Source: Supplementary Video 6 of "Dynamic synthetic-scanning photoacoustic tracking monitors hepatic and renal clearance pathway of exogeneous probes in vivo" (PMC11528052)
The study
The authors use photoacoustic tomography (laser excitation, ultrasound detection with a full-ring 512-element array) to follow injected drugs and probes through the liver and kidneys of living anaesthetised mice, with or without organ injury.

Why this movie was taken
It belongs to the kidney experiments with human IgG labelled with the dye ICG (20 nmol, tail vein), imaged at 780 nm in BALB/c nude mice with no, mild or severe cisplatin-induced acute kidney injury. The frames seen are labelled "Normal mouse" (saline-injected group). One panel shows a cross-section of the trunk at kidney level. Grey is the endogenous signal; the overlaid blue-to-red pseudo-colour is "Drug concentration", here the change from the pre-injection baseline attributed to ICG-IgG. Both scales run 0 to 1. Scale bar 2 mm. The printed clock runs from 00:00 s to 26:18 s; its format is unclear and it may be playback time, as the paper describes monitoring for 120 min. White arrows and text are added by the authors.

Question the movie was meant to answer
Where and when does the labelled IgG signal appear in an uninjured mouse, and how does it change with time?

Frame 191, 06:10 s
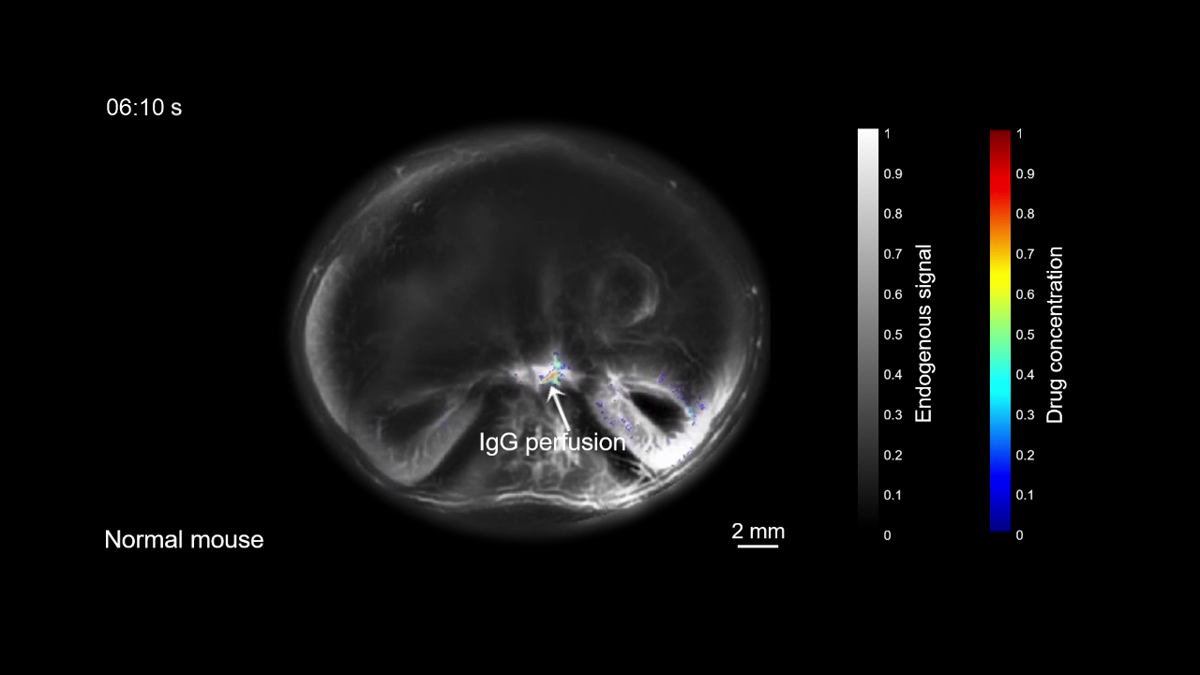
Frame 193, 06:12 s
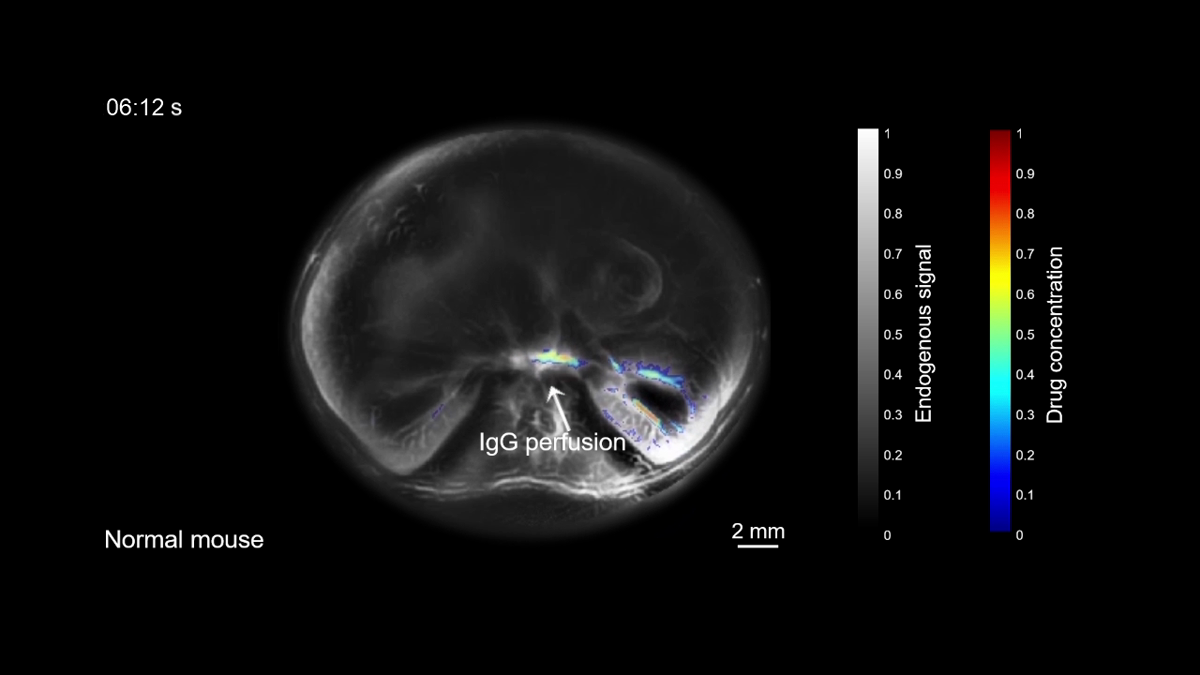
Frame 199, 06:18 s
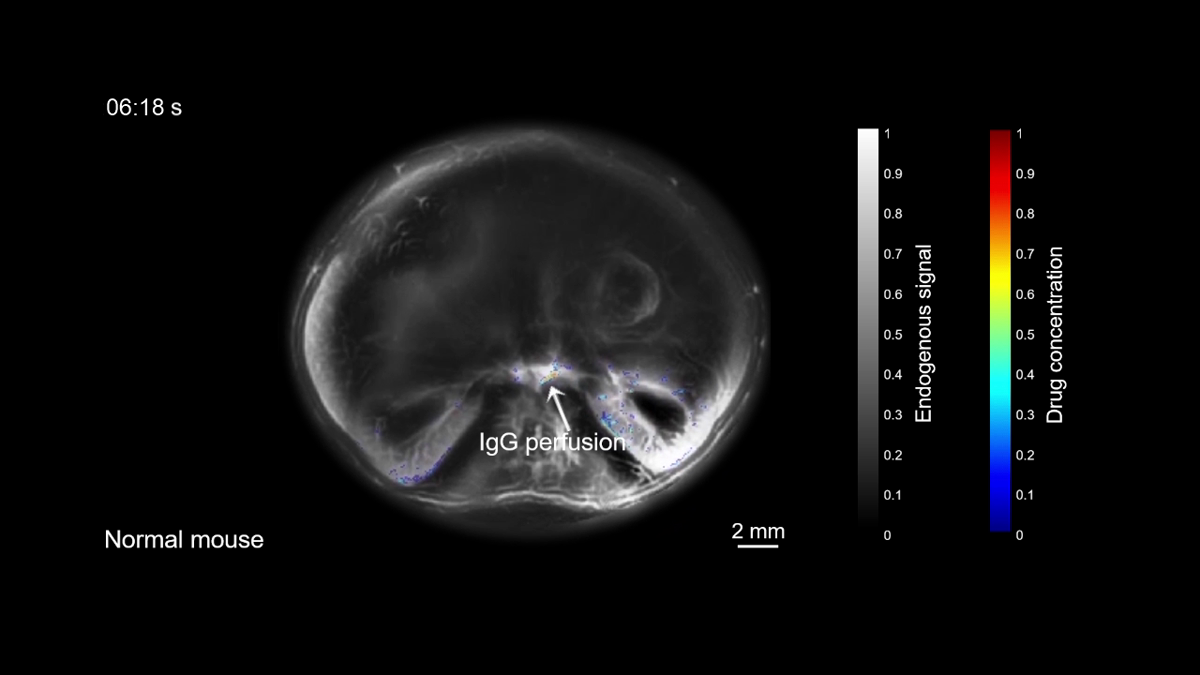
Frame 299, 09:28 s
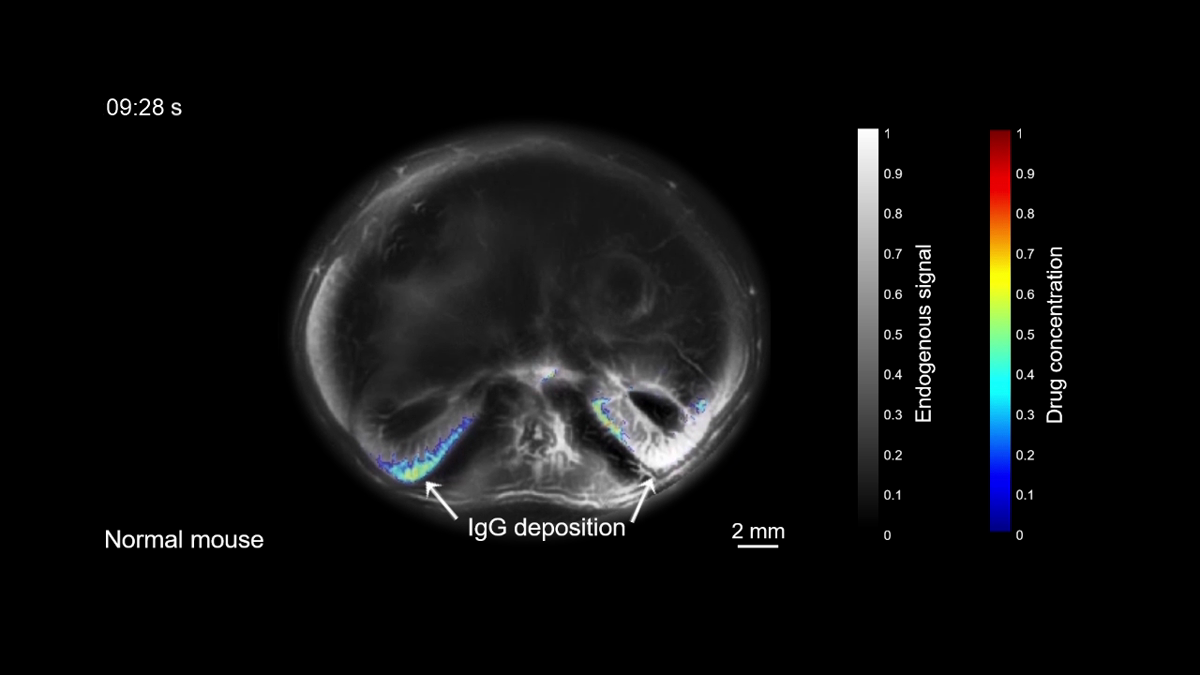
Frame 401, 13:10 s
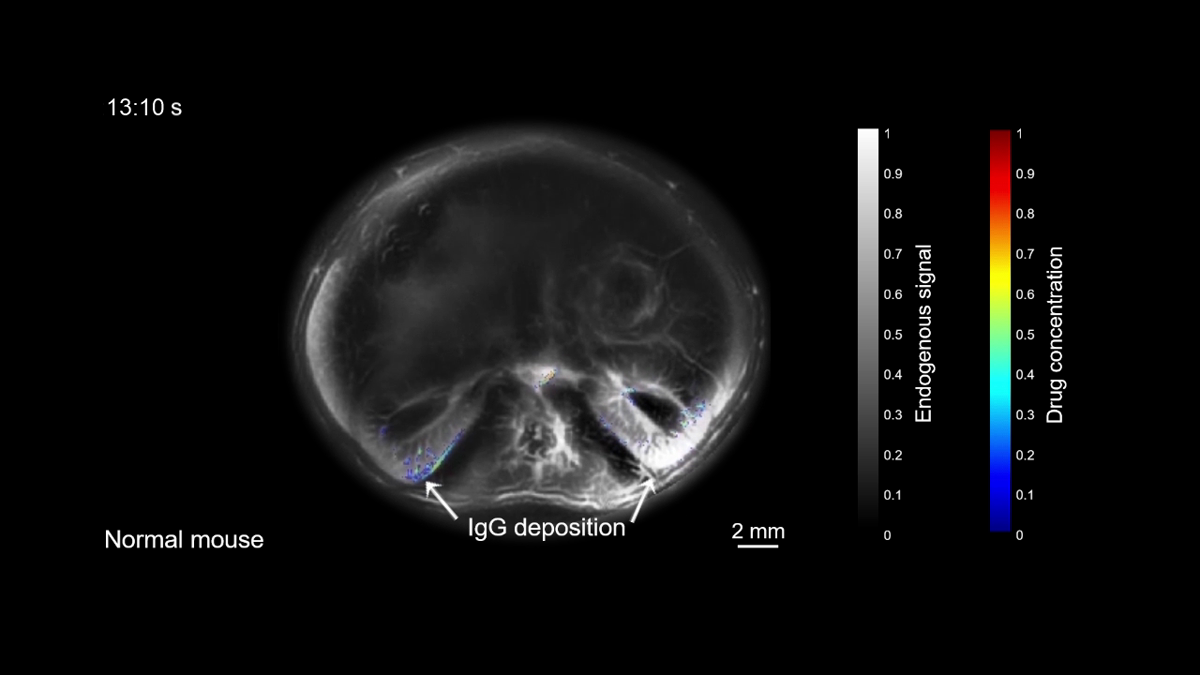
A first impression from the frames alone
Delayed, capsule-side cortical ICG-IgG signal in an uninjured kidney, which then largely fades. Seen: sparse specks (frame 206) become a continuous toothed band by about 07:12, long after label first appears in the great vessels. It holds to about 10:28 and has shrunk to a streak by 13:10. The inner edge follows the radial striations, and inner parenchyma stays bare. Established: intact IgG is mostly held back by the glomerular filter and stays in blood for days, so a cortical peak after the midline signal shrinks is not simple blood content. Inference: temporary holding in glomeruli or proximal tubules, peritubular interstitial leak, or freed dye. The outer-only position is unexplained, because glomeruli also lie in deeper cortex.

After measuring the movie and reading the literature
Labelled antibody briefly lights up outer kidney
In one uninjured mouse, a dye-labelled antibody signal appears in the midline vessels, then as a rim in the outer kidney, and then drops below the display cut-off; its cause is not settled, and the paper already plots a cortical rise and partial fall.

The cause of this kidney rim cannot be settled here: there is no saline or free-dye control, no through-plane data, no tissue taken at the rim's peak and no verified clock. What is seen is firm, in one normal mouse. Colour attributed to labelled human IgG starts at the midline vessels (frame 89), then forms a rim in the outer cortex of the dimmer kidney and medial cortex of the brighter one. In the dimmer kidney it rises from 54 coloured pixels at frame 197 to 1642 at 223, and falls to about 195 at 401 and 6 by 441-480. The first reader's description holds.

Could movement draw it? Rigid in-plane shifts cover at most 138 of 1438 rim pixels, and an inner landmark moves about 0.2 pixel. That rejects rigid in-plane motion only. The rim sits partly in the longest gap between breaths, while the whole slice changes brightness, so posture or through-plane change remains possible. The rim recurs in both kidneys of one severely injured mouse in Video 7, and one kidney stays lit; some kidney colour there precedes it.

Differences below 20% of maximum are removed. Rim size follows frame brightness at its peak (r = 0.77, 25 images), only weakly later (r = 0.29, 87 images). Late colour returns in 5 of 19 bright images against 1 of 68 others, over at most 48% of the rim. Against a hidden persistent signal, the same pixels end below baseline in grey, 97.6 versus 106.2. The cut-off shapes the rim; it does not explain the whole fade.

The clock counts seconds and 1/30-s frames of playback. In 13 of 13 breaths displacement and recovery follow over successive images, and no clear splice was found. I infer near-continuous recording over tens of seconds, so lag and fade may be bolus passage; hidden cuts, and the paper's 120 min, stand against this. Free ICG in mouse kidney peaks within about 30 s and decays (PMC5909364).

The paper says IgG is mainly cortical and can be excreted by normal kidney. Its normal cortex signal is about 0.15 before, 0.21 at 30 min and 0.18 at 120 min: a partial fall, unlike the movie. Its authors arrow glomerular IgG in normal kidney, so brief holding is possible, but blood, tubules and freed dye are not separated.

Verdict: a real display feature, largely reported already, cause untested. Raw cortex, medulla and aorta traces on a real clock, with saline and free-ICG animals, would decide it.

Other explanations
1. Brief renal holding of conjugate, glomerular or tubular (about 20%). For: authors arrow glomerular IgG in the normal-mouse panel, Fig 4r; Fig 4h cortex still above baseline at 120 min. Against: kidneys were taken two hours after injection, not at the band; glomeruli, capillaries and tubules are not resolved; no timed sections.
2. Free ICG or altered conjugate (about 8%). For: 10:1 dye:protein. Against: desalting column. Untested.
3. Through-plane motion, posture or illumination change between breaths 193 and 301 (about 17%). For: the longest gap between breaths, whole-slice positive and negative change, belly down about 16%; midline colour falls at breath 193. Against: band outlasts the interval to about 401; rim recurs in Video 7; rigid shift fails. Only rigid in-plane motion is rejected.
4. Interstitial leak: no evidence for or against.

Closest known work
Nearest, opened: PMC11528052, the source paper: same probe and group, cortical signal with partial decline. Left as new: only the descriptive near-complete loss of colour and the rim's shape, in 1 mouse.
PMC5909364 (opened, passages): 780 nm photoacoustics of free ICG in mice; kidney peaks within about 30 s then decays. Differs: free dye, organ-level.
PMC7250811 (opened, passages): IRDye 800 in mouse kidney, one cortical peak then decay. Differs: small-molecule dye.
PMC6392300 (not opened, abstract opening): podocyte IgG transcytosis; a lead only.
PMC12128961 (not opened, abstract opening): cisplatin peritubular perfusion defects; a lead only.

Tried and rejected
- Rigid kidney displacement: the apparent 2.5 px shift was measured in a region including the painted cortex; the inner landmark moved 0.2 px and simulated shifts fail.
- Fade wholly a threshold effect: rejected. Brightness-linked returns exist (5 of 19 bright versus 1 of 68 other images) but cover at most 48% of the band, and the grey excess disappears.
- Cut at the label change: no outlying adjacent-frame change at frames 209-213.
- Even 120-min time-lapse: hard to reconcile with 13 of 13 ordered breaths.
- Two scripts ran out of memory and were redone.

